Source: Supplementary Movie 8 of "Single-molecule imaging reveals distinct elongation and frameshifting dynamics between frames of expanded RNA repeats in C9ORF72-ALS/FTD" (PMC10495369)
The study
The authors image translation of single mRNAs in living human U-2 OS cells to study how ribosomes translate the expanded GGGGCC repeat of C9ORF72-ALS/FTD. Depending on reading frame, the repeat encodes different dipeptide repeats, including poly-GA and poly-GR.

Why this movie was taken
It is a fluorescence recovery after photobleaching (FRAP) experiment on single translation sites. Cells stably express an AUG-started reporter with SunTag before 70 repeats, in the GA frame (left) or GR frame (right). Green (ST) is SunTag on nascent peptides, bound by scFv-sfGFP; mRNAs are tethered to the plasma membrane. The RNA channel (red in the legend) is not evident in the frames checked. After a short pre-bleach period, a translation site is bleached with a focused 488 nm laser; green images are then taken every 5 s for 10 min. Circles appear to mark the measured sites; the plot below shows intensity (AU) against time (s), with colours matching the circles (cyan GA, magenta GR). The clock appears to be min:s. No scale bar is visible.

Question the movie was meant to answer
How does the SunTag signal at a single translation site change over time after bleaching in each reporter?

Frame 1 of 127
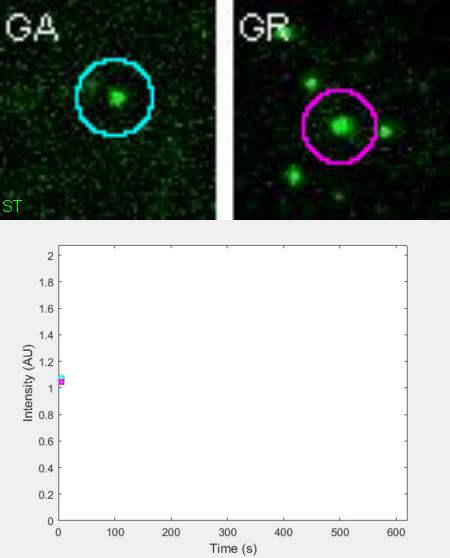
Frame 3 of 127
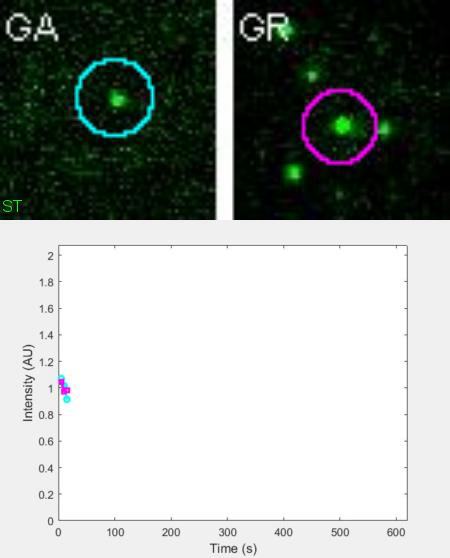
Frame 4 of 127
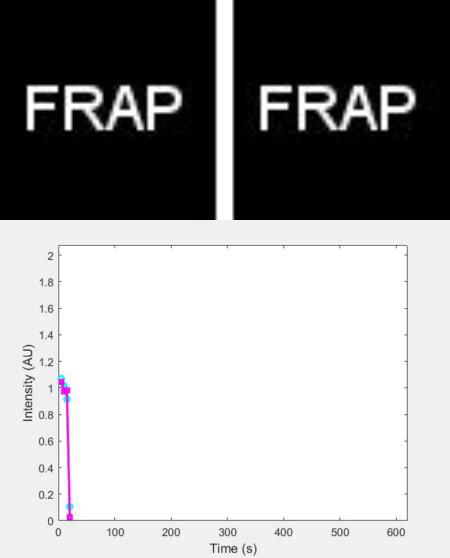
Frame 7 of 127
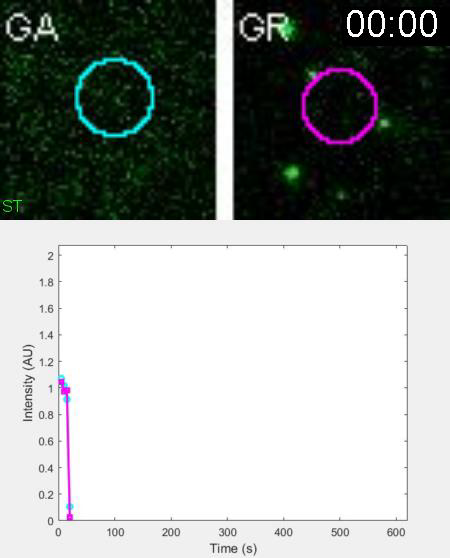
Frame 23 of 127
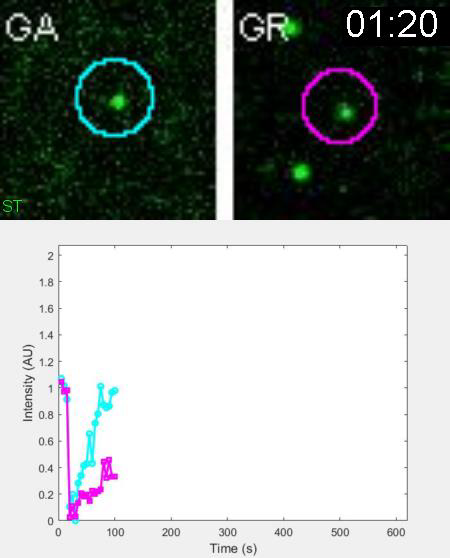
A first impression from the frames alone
A GR focus fades after the bleach and a new one grows at nearly the same place about 5 min later: possible off-then-on switch of one mRNA. Seen: a focus next to the GR site is present before the bleach, is partly bleached, regains its signal by about 20 s, and is only a faint remnant or gone by 35-40 s. From about 330 s a spot appears on the same side, first barely detectable, and grows until it rivals the persistent neighbour by 540-600 s. By eye, its offset from the circled site differs from that of the lost focus by less than the foci wander relative to each other during the movie. My notes treated these as two objects. Inference: one tethered GR mRNA may have emptied, stayed silent for nearly 5 min, then reloaded over about 3 min. Tethering makes reappearance nearby meaningful. If so, GR mRNAs can switch off and restart, and their ribosomes are not all permanently stalled. Another mRNA moving in, or z-motion, remains possible.

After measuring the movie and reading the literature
A protein-making spot vanishes and later regrows nearby
Beside the bleached spot, one other protein-making spot went dark within half a minute and a spot later regrew almost in the same place, but because the movie shows no RNA signal it cannot be said whether the same RNA restarted.

The deciding test cannot be run: the movie shows no RNA channel, so nothing proves that one mRNA went off and came back on. What can be said rests on one event among four unbleached GR foci.

That event is real. The focus beside the bleached site measures 163-186 before the bleach, 80 just after, 182 at 20 s, and about 20-30 by 45-75 s. From 80 to 215 s its position is indistinguishable from 100 empty sites, although a dim neighbour is plainly measured in those frames. A spot then rises 12-14 px from the remnant, at 1.00 per s, to a plateau of 250. The persistent neighbour stays bright throughout. The reader's 'nearly 5 min' of silence needs narrowing: a faint signal appears at the later position at 220-255 s, goes, and returns from 300 s.

The rise is best read, by inference, as a tethered mRNA filling with ribosomes. It is steady, no continuous approach track is seen, and the early flicker fits an mRNA already in place. Against a simple version, it is about half as fast as the bleached site's initial recovery. Proximity favours the same mRNA, but other silent mRNAs are common in these cells.

The loss is the awkward half. It takes about 25 s, while median GR run-off is about 13 min (Fig. 4f), so ribosomes simply finishing does not explain it. Leaving the TIRF layer, loss of that mRNA, or abrupt clearance remain possible and untested. A laser effect is also possible: the two foci nearest the bleach faded and the two farther did not, but with four foci this has a 1 in 6 chance. Constant width does not exclude axial motion in TIRF. In-plane jitter did not mark this focus out.

Other movies do not help. None of five opened is an undrugged AUG-GR SunTag movie, and Movie 5 showed 0 clear restarts in 20 long RNA tracks, with the dim tracks unusable.

The behaviour itself is known. The source paper's Fig. 1d plots a GA repeat mRNA dropping steeply to zero and returning, though its FRAP figure shows only bleached sites. PMC4889334 reports 67 of 104 shut-down mRNAs restarting, about 60% within 10 min. What is left as new is at most a single unproven example in the GR elongation reporter, made slightly unusual by the fast loss. The RNA channel of this recording, which the movie description says was acquired every 15 s, would settle it.

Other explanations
1. A different mRNA nearby switches on after the first leaves: about 35%. For: fast loss; R regained its signal (80 to 182) in 20 s while the bleached site was at about 41% of its pre-bleach value (123 of about 302), suggesting R moved rather than resynthesised. Against: proximity. The early flicker does not discriminate.

2. Axial motion in TIRF of one continuously translating mRNA: about 20%. For: TIRF dims a receding spot without broadening; the flicker at 220-255 s followed by loss also fits an object going in and out; R is erratic in the first 45 s. Against: R does not co-vary with P after 330 s (r=-0.02), so no common focus shift; a steady 200 s rise is slow for membrane jitter. In-plane jitter in frames 7-15 does not single R out (R 3.1, P 3.2, F 1.4 px), which weakens the 'R was moving' argument.

3. The bleaching laser causes the loss (may combine with any of the above): about 25%. For: the two nearest foci (R 42 px, U about 51 px) fade in the first 45 s, the two farther (P, F about 69-70 px) do not; 1 in 6 by chance with four foci. Against: R first regained full signal.

4. Noise, splice or display: under 3%.

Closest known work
PMC4889334 (Cell 2016; opened, passages read): membrane-tethered SunTag mRNAs in U2OS cells shut down and restart; 67 of 104 re-initiated and largely recovered, about 60% within 10 min; 0.29 cycles per mRNA per hour; many newly tethered mRNAs start dark and switch on within 1-5 min. Same: tethering, dark gap of minutes, gradual reload. Differs: RNA followed throughout, no repeats, no bleach, and the decline ran at ribosome run-off speed.
PMC10495369 (source; opened): Fig. 1d shows off-then-on on a single repeat mRNA in the GA RAN reporter, with a steep drop.
Left as new: at most one possible example in the AUG-driven GR elongation reporter, without RNA proof.
PMC13090027, PMC9187665, PMC8077512: search results only, not opened, not used.

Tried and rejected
- Noise, splice, display artefact: rejected.
- 'Nothing at all in the dark gap': came out against me; faint signal at 220-255 s.
- 'Rise matches the bleached site's loading rate': came out against me; about half.
- 'R was jittering in-plane before it was lost': not special to R.
- Common focus shift: R and P uncorrelated after 330 s. Spot width is not decisive in TIRF.
- Automatic on-off-on counts in Movies 2, 7, 9 and track-end falls in Movies 7, 9: contaminated by crossings, labels and tracking breaks; no rate taken.
- R's partial bleach as the cause of its loss: R regained its full signal first.

